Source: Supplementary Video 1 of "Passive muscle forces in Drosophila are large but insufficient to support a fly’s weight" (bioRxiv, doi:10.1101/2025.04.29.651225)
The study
The authors measure passive torques at the joints of an intact fly leg. They silence the motor neurons with light, so that only gravity and passive forces act on the leg, and record its posture at different body angles.

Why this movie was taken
It is an example of the tethered preparation. Adult female flies, VGlut(OK371)-Gal4; UAS-GtACR1, express a light-gated anion channel in glutamatergic neurons, which include the motor neurons; green light silences them. The fly is glued to a tether, with a wire cross on its back marking the body axes. A small piece of wire (0.19 mg, about 20 times the leg's mass) is glued to the distal tarsus of one leg; in most experiments the other legs were removed. Greyscale, single view; the method uses two cameras at 50 Hz under 850 nm light, with visible light filtered out. The top-right cue shows when inactivation is on; there are two inactivation phases. Protocol: 8 s inactivation alternating with 2 s rest. Playback speed and scale are not given.

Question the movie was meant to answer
What do the weighted leg's posture and movement look like with and without motor neuron inactivation?

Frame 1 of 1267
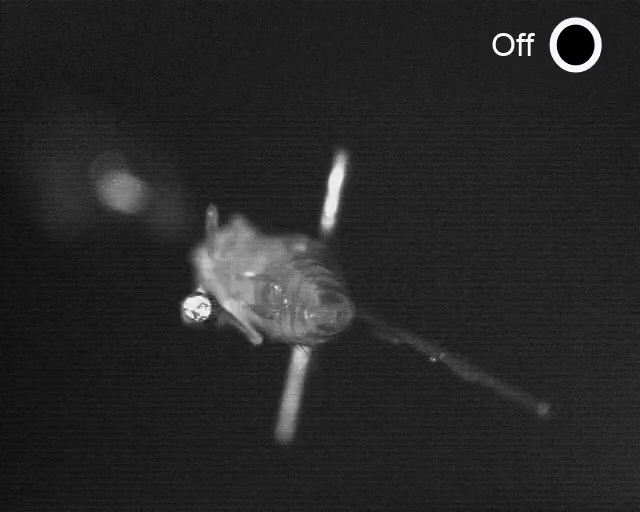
This is an intact fly leg joined to a living nervous system, with its motor output under optical control. Normally, glutamatergic motor neurons in the ventral nerve cord excite antagonistic leg muscles, which pull on tendons to turn the joints, while mostly cholinergic proprioceptors report position and load. Beneath that active drive lie passive torques from stretched muscle, tendon, cuticle and joint membrane. In small limbs these can rival or exceed the leg's own weight, so posture need not simply follow gravity; the wire on the tarsus raises the gravitational load enough to test them. Green light will open GtACR1 chloride channels and should shunt motor neuron firing. The muscles keep their passive stiffness, although VGlut also marks central glutamatergic neurons, which would be silenced too.

The cue reads Off, so the motor neurons are free to fire. The fly is fixed by its tether, with the banded abdomen and paler thorax visible between the rods of the body-axis cross. A leg segment lies folded near the thorax, and the bright, round object beside it is probably the wire weight seen nearly end-on. This fits a leg held flexed under load, but one frame cannot separate active muscle tension from passive support, or show whether the leg is moving.

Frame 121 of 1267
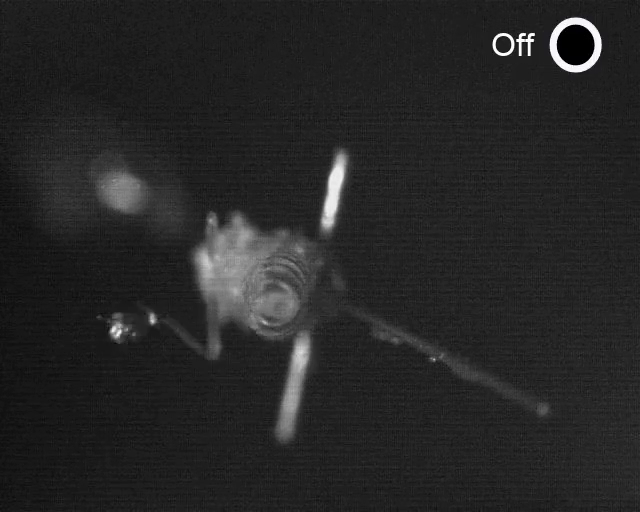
With its motor neurons free to fire, the fly actively repositions the loaded leg. Body angle and load stay constant, yet the leg takes up several different postures, so changing muscle torque must be driving the shifts. Tightly folded, the leg first jerks the weight back and forth beside the thorax, mostly toward the head, then moves it out to the side and holds almost still for about a second at 50 Hz. The hold ends in a sudden kick: the folded leg swings toward the abdomen, carrying the weight with it, and reverses within about 0.1 s. By the current frame the knee has swung away from the abdomen and the femur–tibia angle has opened, carrying the tarsus and its wire outward. This confirms that the round object was the weight.

The abdomen bends sharply during the kick, while the cross stays fixed, so the fly is moving its body segments rather than being rotated. This looks like a coordinated bout of struggling or searching, perhaps prompted by load feedback from the leg. In the fly tibia, slow motor neurons sustain small postural forces and fast ones drive ballistic movements (PMC7347388). Similar recruitment is plausible here, but passive torques could share in the steady hold.

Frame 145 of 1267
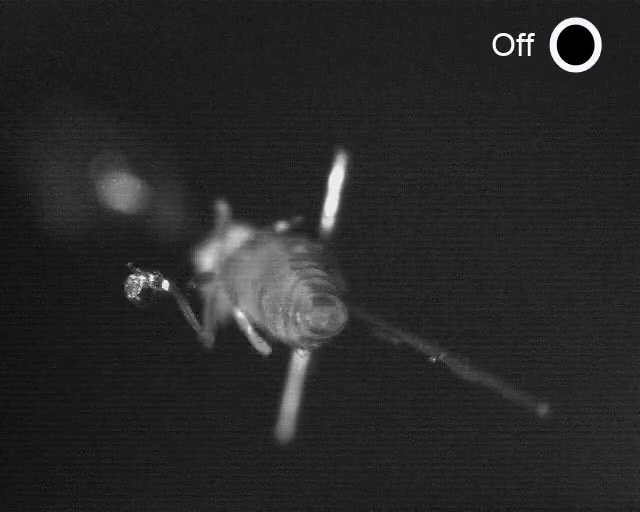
The fly keeps driving its muscles, and the activity now extends beyond the weighted leg. That leg flexes at the femur–tibia joint in two steps with a reversal between them: the tibia closes toward the femur, partly reopens, then draws in again at the end, bringing the weight toward the body while the knee shifts little. Flexor and extensor motor neurons probably trade dominance here, with flexors winning overall, and passive stiffness may help to reopen the joint. Some of the change could be the leg turning in depth, since this is one view.

Meanwhile the abdomen swings away from the weighted leg and lengthens in view, presumably through its body-wall muscles. Short appendages also swing into view on both sides of the body; the one between the weighted leg and the abdomen repeatedly retracts and reappears. These are probably stumps of the removed legs, whose proximal muscles would still be innervated. Such widespread movement supports a whole-body struggling bout, rather than a reflex confined to the loaded leg.

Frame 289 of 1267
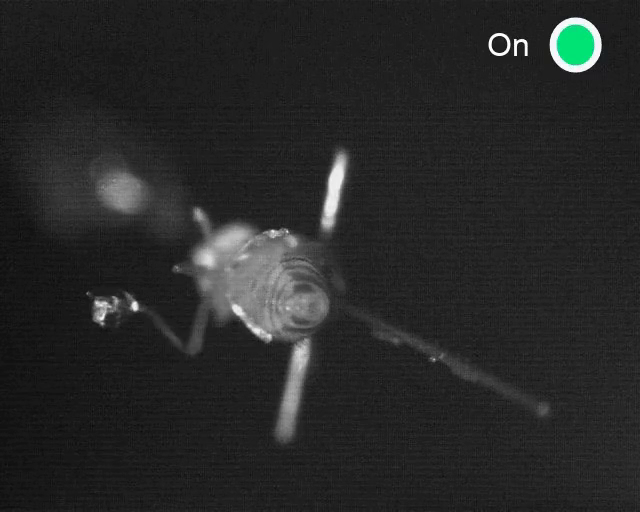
Light now opens GtACR1, and the fly appears to give up its active posture for one set by passive forces. Before the cue, the weighted leg returns again and again to a flexed hold, but muscle drive breaks that hold in abrupt excursions. The tibia is flung open twice early in the interval, and about a second later the leg kicks toward the abdomen, recovering within about 0.1 s. After that it makes only brief dips of the tarsus and wire that reverse. The stump opposite keeps swinging between positions until the light, so motor drive is still strong.

By the current frame, with the cue on for only about 0.1 s, the femur has swung away from the body and the femur–tibia angle has opened, carrying the weight outward. The abdomen foreshortens toward the midline, and the stumps lie almost symmetrically along its sides. This joint change across the body fits loss of motor neuron drive: chloride conductance would shunt firing, letting muscle tension decay. Yet the weighted leg remains bent, probably because passive joint torques balance part of the load. One view cannot exclude rotation in depth, and so short a time under light cannot show whether the leg has settled or is still relaxing.

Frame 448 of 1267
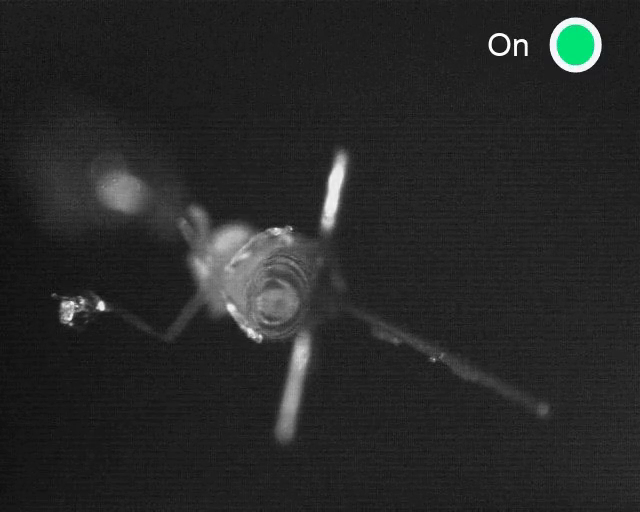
With the motor neurons silenced, the leg relaxes toward a stable passive posture, answering the question left open by the first On frame. The femur swings farther away from the body and the femur–tibia joint opens, carrying the weight outward. Most of this happens within about half a second at 50 Hz; a slower creep follows and has not stopped by the current frame. The abdomen shifts toward the leg, and the short appendages near the head draw together.

This fast-then-slow course fits residual muscle tension decaying while viscoelastic muscle, tendon and joint tissues yield to the load; passive honeybee abdominal muscle also relaxes in a rapid and then a slow stage (PMC10205004). The bent, nearly still leg probably marks where passive torques balance gravity. The whole body falling quiet contrasts with the earlier struggling and argues against continued motor drive, although weak residual tone cannot be excluded. Late in the interval the weight tips once against the still tibia and recovers within about 0.1 s, which could be a small tarsal twitch or an air disturbance.

The glinting pair flanking the abdomen barely shifts. These are probably leg stumps resting against it, since the one beside the weighted leg stood out from the thorax before silencing.

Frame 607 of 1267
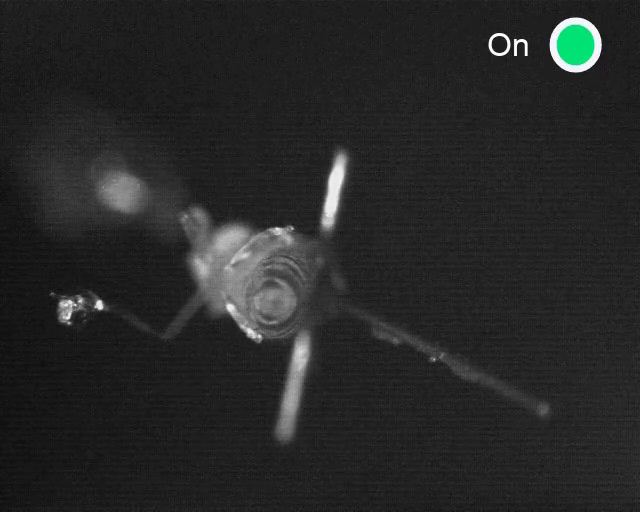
The silenced leg keeps its passive posture, with only a trace of further creep. The knee and weight edge the same way by a tiny amount, and the femur–tibia angle hardly changes, so most of this drift probably comes from joints nearer the body. The short appendages near the head, probably leg stumps, also close the narrow gap between their tips gradually. The leg is very close to equilibrium but still relaxing slightly, by about 3% of the tibia's projected length over the 3 s of this interval at 50 Hz.

Slow, smooth drift without twitches or reversals fits stress relaxation in passive muscle, tendon and joint tissue, perhaps with the last residual tension fading. A fly struggling this vigorously before the light would be unlikely to stay so quiet if its motor neurons were still firing. With active drive largely removed, the leg still does not straighten or collapse under a weight about 20 times its own mass. Passive joint torques are therefore probably carrying much of that load, though joint limits could contribute.

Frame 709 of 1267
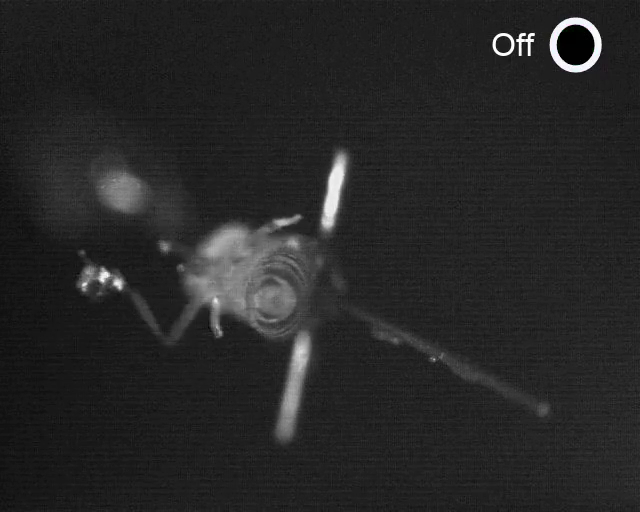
Motor drive returns once the light goes off, and the muscles quickly pull the leg out of its passive equilibrium. While the cue stays On, the leg only creeps on, more slowly than before. Within about 0.2 s of the switch at 50 Hz, the tibia first flexes a little, drawing the weight toward the head, then swings open toward the abdomen. It folds, opens again more than once, and has flexed once more by the current frame. The knee moves much less than the weight, so this probably reflects alternating flexor and extensor drive at the femur–tibia joint, though rotation in depth may contribute.

The paired stumps near the head separate early, just as the tibia first opens. By the current frame, the glinting pair has left the abdomen's sides, and short jointed appendages project from the thorax. These are probably the same structures, which supports reading them as leg stumps.

GtACR1 channels close in darkness, letting motor neurons fire again; rebound excitation or load feedback might strengthen this burst. In fly larvae with the same kind of silencing, crawling resumes about 1 s after light-off (PMC5653863). Such rapid recovery argues that the stillness came from reversible silencing, not fatigue or damage.

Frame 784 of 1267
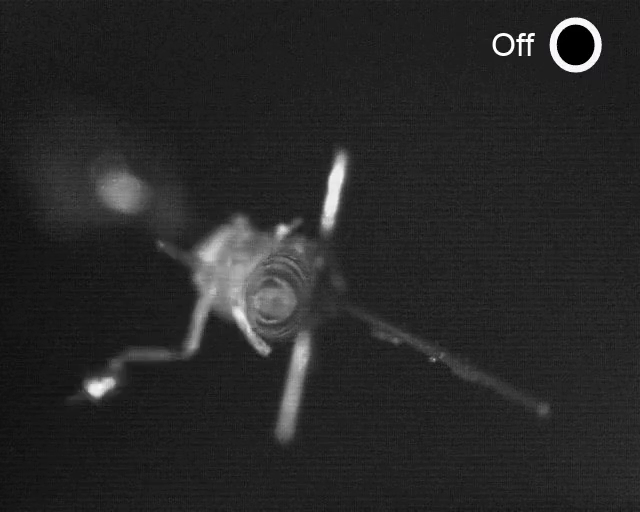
With firing restored, the motor system drives the loaded leg through repeated extension and flexion rather than returning it to one posture. The tibia is flung open about eight times in this interval, at irregular gaps of roughly 0.1–0.25 s at 50 Hz, and folds against the femur between openings, once holding the tight fold briefly. Body angle and load are unchanged, so these reversals need alternating extensor and flexor torque, probably with passive stiffness helping to brake and return the tibia. The femur joins in too: it swings toward the abdomen with several of the folds and toward the head with some of the reaches, so muscles nearer the body are active. The last opening comes just before the current frame.

Several short appendages around the thorax extend and withdraw at different times, strengthening their identification as leg stumps whose proximal muscles still work. The abdomen barely moves, so this bout is more leg-centred than the earlier struggling. The alternation resembles searching or attempted stepping, probably from central pattern-generating circuits shaped by proprioceptive feedback. It is slower than the roughly 0.14 s extension–flexion cycles of fly grooming (PMC12844901), perhaps because of the added load, and its gaps are too uneven to call a steady rhythm.

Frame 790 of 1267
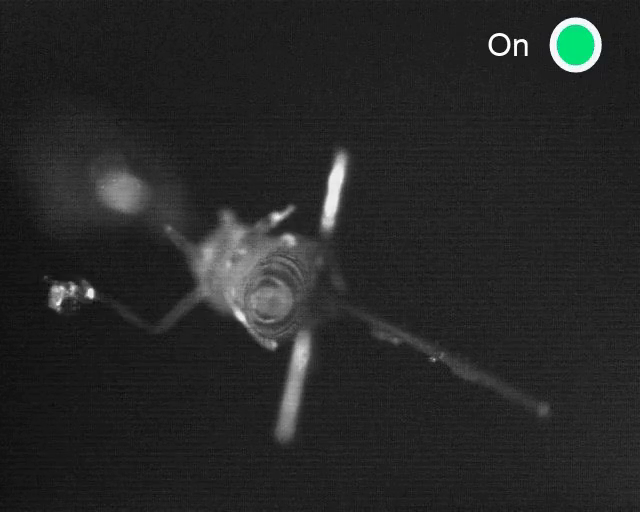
The light silences the motor neurons a second time, and the loaded leg quickly leaves its active posture. GtACR1 probably shunts firing within milliseconds, so muscle tension falls and gravity, inertia and passive joint torques take over. The femur swings away from the abdomen, as in the first inactivation, and carries the weight outward and toward the head.

This time the femur–tibia angle ends nearly unchanged, so the tibia travels along with the femur and most of the release must be at joints nearer the body. The tarsus, bent at the last frame, comes into line with the tibia. The weight sharpens as it moves, so some rotation in depth is likely.

The leg stumps shift around the cue and then barely move while the weighted leg is still travelling, probably because they carry so little load. The movement starts too close to the cue to exclude a last active swing, and the leg may not have settled.

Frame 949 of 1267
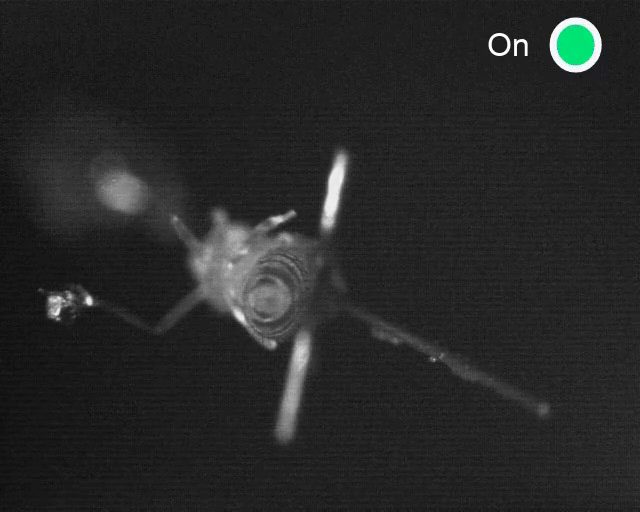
The silenced leg overshoots, swings back and settles into a second passive posture. The weight first drops back toward the abdomen by about a fifth of the tibia's projected length, then rebounds by a smaller amount, and is near rest within about 0.1 s at 50 Hz. The knee shifts far less than the weight, so most of this damped swing is at the femur–tibia joint, which opens and then recloses slightly. A light, unloaded leg would probably stop without swinging; here the wire's inertia works against passive stiffness and damping. The first inactivation showed no such swing, probably because that leg started from a quieter hold.

After that the leg stays almost still, creeping by about 1% of the tibia's length. The leg stumps near the head also draw together early and then creep very slightly, as in the first inactivation. With little load to pull them, they are probably moved by elastic recoil of their own muscles and joints as active tension fades.

The sustained quiet again fits silenced motor neurons, with passive torques holding the weight in a bent-leg posture. Similar settling after a different bout of activity suggests a repeatable mechanical equilibrium, although residual tone or joint limits could still contribute.

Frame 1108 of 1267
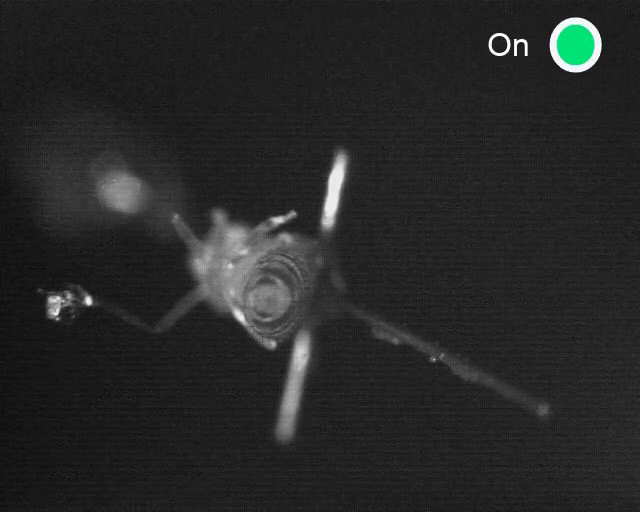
The silenced leg stays in its second passive posture, apart from a very slow drift: over this interval the weight moves outward by less than 1% of the tibia's projected length, and the leg stump nearest the head creeps slightly too. If the movie keeps the camera's 50 Hz frames, which the lengths of the On and Off phases support, this near-hold lasts about three seconds. That is probably long compared with the decay of active tension in a fly leg muscle, so residual contraction becomes a weaker explanation for the bent leg. Stretched muscle, tendon and joint tissue, perhaps with joint limits, probably balance the weight.

At a similar stage of the first inactivation the leg was creeping about three to four times as far. The tissues may have been left less strained by the preceding bout, or may already have relaxed under the load, but two phases cannot separate these. Near-stillness also cannot show how stiff each joint is; that needs the posture to be compared across body angles.

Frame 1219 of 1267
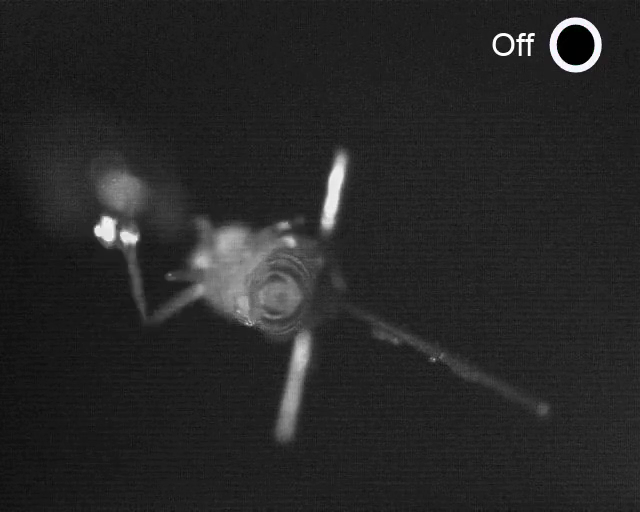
Motor drive returns after the second inactivation, weakly at first and then in full. The silenced leg holds its passive posture to the end of the light. About 0.2 s after the cue turns Off, assuming 50 Hz frames, the tarsus and its weight begin to lift slightly toward the head while the knee stays still. At about 0.5 s the tibia folds sharply toward the femur. The leg then kicks open toward the abdomen, and by the current frame it has been thrown back, with the tibia folded and the weight carried far toward the head. Muscles nearer the body must share in these swings, because the femur turns too, although the sharper, longer-looking tibia suggests some rotation in depth.

The leg stumps change position with the kick, and the abdomen shifts slightly, so the body is activated broadly rather than through a reflex in one leg. The small lift before the large fold would fit slow, low-force motor neurons firing before fast ones, the usual order at the fly tibia (PMC7347388). Channel closure, chloride clearance or the time central circuits need to restart could set the delay, and so could the fly's own timing. Stillness alone therefore does not prove silencing; repeated settling under light, followed by renewed movement, is the stronger evidence.

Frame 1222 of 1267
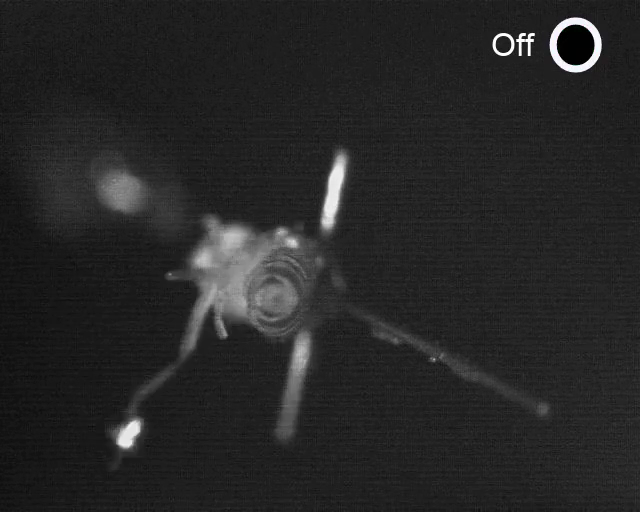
The muscles abruptly fling the loaded leg open again, one of the fastest movements so far. Within three frames, about 60 ms at 50 Hz, the femur swings toward the abdomen and the femur–tibia joint opens from sharply bent to nearly straight, sweeping the weight to the abdomen's side of the leg. Muscles nearer the body and the tibia extensor probably fire together, perhaps through fast motor neurons. Such speed under this load points to active torque. Passive recoil may help start the opening, but it should return the leg toward its resting posture rather than carry it here; in locusts, a released tibia slows as it nears its rest angle (PMC3739007). The weight's momentum and rotation in depth could exaggerate the swing.

The tarsus bends against the tibia, probably because the heavy wire lags. Meanwhile the glinting structure beside the abdomen disappears and a short jointed appendage projects between leg and abdomen, further supporting its identity as a leg stump. Its movement alongside the leg, in a second kick so soon after the first, suggests coordinated struggling, not a reflex at one joint.

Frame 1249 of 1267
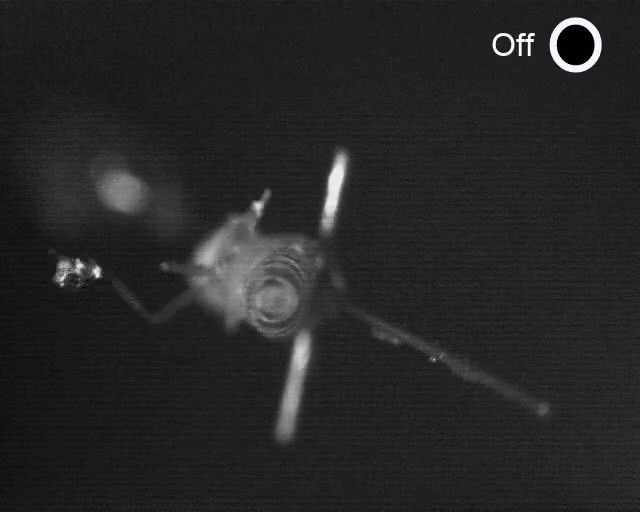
The motor system now moves the loaded leg through rapid, repeated multi-joint cycles. From the opened pose the tibia folds and is flung open again three times, at roughly 0.12 s per cycle at 50 Hz. In the first and third of these openings the femur points toward the abdomen; in the second the leg reaches out to the side. After the last, the leg folds and the femur draws close to the abdomen with the tibia tightly bent, then swings outward. The leg currently holds its weight out to the side with the knee partly open. Antagonist muscles at several joints probably alternate, while passive stiffness and the wire's inertia help brake and reverse each swing.

The pace is close to the extension–flexion cycles of about 0.14 s in fly grooming (PMC12844901), so premotor circuits seem able to drive this weight near a natural rhythm. Repeated cycles make searching, grooming-like movement or attempted stepping more likely than a single kick, although one view and few cycles cannot establish a central rhythm. Leg stumps extend and withdraw meanwhile, including one that now projects from the opposite side. With their distal segments gone, they probably reveal drive still reaching proximal muscles. One short appendage beside the leg barely moves, so not every such structure need be an active stump.

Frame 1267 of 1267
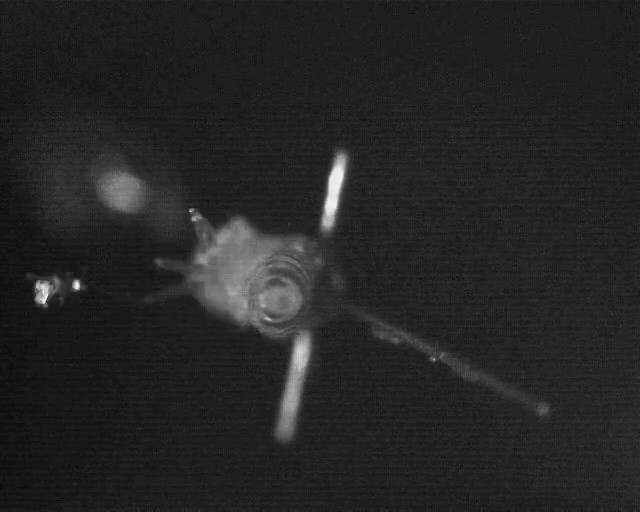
The motor system drives the loaded leg through two more cycles, slower than the last and reaching outward rather than toward the abdomen. Each time the femur swings toward the abdomen with the tibia folded, then the femur swings outward and the femur–tibia joint opens until the leg looks almost straight. Between the cycles the tibia flexes toward the head; in the second, the leg holds its folded pose briefly before extending. At 50 Hz each cycle takes roughly 0.2 s, still implying rapid alternation of antagonist muscles despite the weight.

The opposite stump points toward the abdomen when the femur does, and toward the head when the weighted leg reaches out. This loose coupling suggests shared central drive, as in struggling or attempted stepping, though few cycles are visible. The short appendage I called barely moving does tilt a little.

The cue disappears, but under 2 s have probably passed since light-off, so firing likely continues. Unlike the bent, nearly still posture that passive torques probably maintained under silencing, active muscles keep redirecting the same load, although rotation in depth may exaggerate the straightening.

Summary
The fly's leg posture reflects a balance among active muscle torque, passive joint torque and gravity; GtACR1 lets light remove most of the active part. Times assume that the movie keeps 50 Hz frames, which the phase lengths support. For about the first 5.7 s, motor neurons are free to fire: the fly holds the weighted leg flexed, breaks the hold with abrupt kicks, bends its abdomen and swings probable leg stumps. With light on (about 5.7 to 13.6 s), the femur swings outward, the femur–tibia joint opens, and the leg releases within about half a second, then creeps ever more slowly until the light ends. In the dark interval (about 13.6 to 15.7 s) the muscles restart within 0.2 s and fling the tibia open repeatedly, roughly every 0.2 s. The second inactivation (about 15.7 to 23.6 s) gives a quick release, a brief damped swing and a steady bent posture with very slow drift. Slight movement resumes about 0.2 s after the light goes off and the first large fold at about 0.5 s, and the movie ends at 25.3 s during fast multi-joint cycles.

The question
Without inactivation, the fly moves the weighted leg through many postures, from tightly folded to nearly straight, with holds and rapid reversals (frames 1–283, 688–784 and 1207–1267). With inactivation, the leg releases quickly and then stays bent and almost still, with the weight held outward (frames 289–676 and 790–1180). Probably passive torques, perhaps helped by joint limits, balance the load.

The movie answers the qualitative question clearly: both inactivations give the same contrast. It answers only partly what sets the posture, because one view cannot give three-dimensional joint angles, one body angle cannot give stiffness, and the movie includes no light-only control. Stillness also outlasts each light period briefly, so stillness alone does not prove silencing.

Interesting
1. The silenced leg creeps in both light periods, but about three to four times as far in the first as at a similar stage of the second. Its passive tissues may retain a history of recent load or contraction. Confidence is low with two phases; many repeats with controlled pre-stretch and rest, tracked by both cameras, would test this.

2. Both restarts begin within about 0.2 s of light-off, but the second starts as a slight lift of the tarsus and only reaches a large fold at about 0.5 s. Channel closure would probably be alike both times, so circuit restart, graded recruitment of slow then fast motor neurons, or behavioural choice may set the difference. The difference is visible, but its cause is open. Motor neuron or muscle recordings across light-off, with flies lacking GtACR1 as controls, could separate these.

3. The opposite appendage, probably a leg stump, moves with the weighted leg in the final cycles. This suggests shared central drive without distal feedback from that stump. Confidence is moderate for the coupling and low for a pattern generator; tracking phase over many bouts while silencing the remaining proprioceptors would test it.

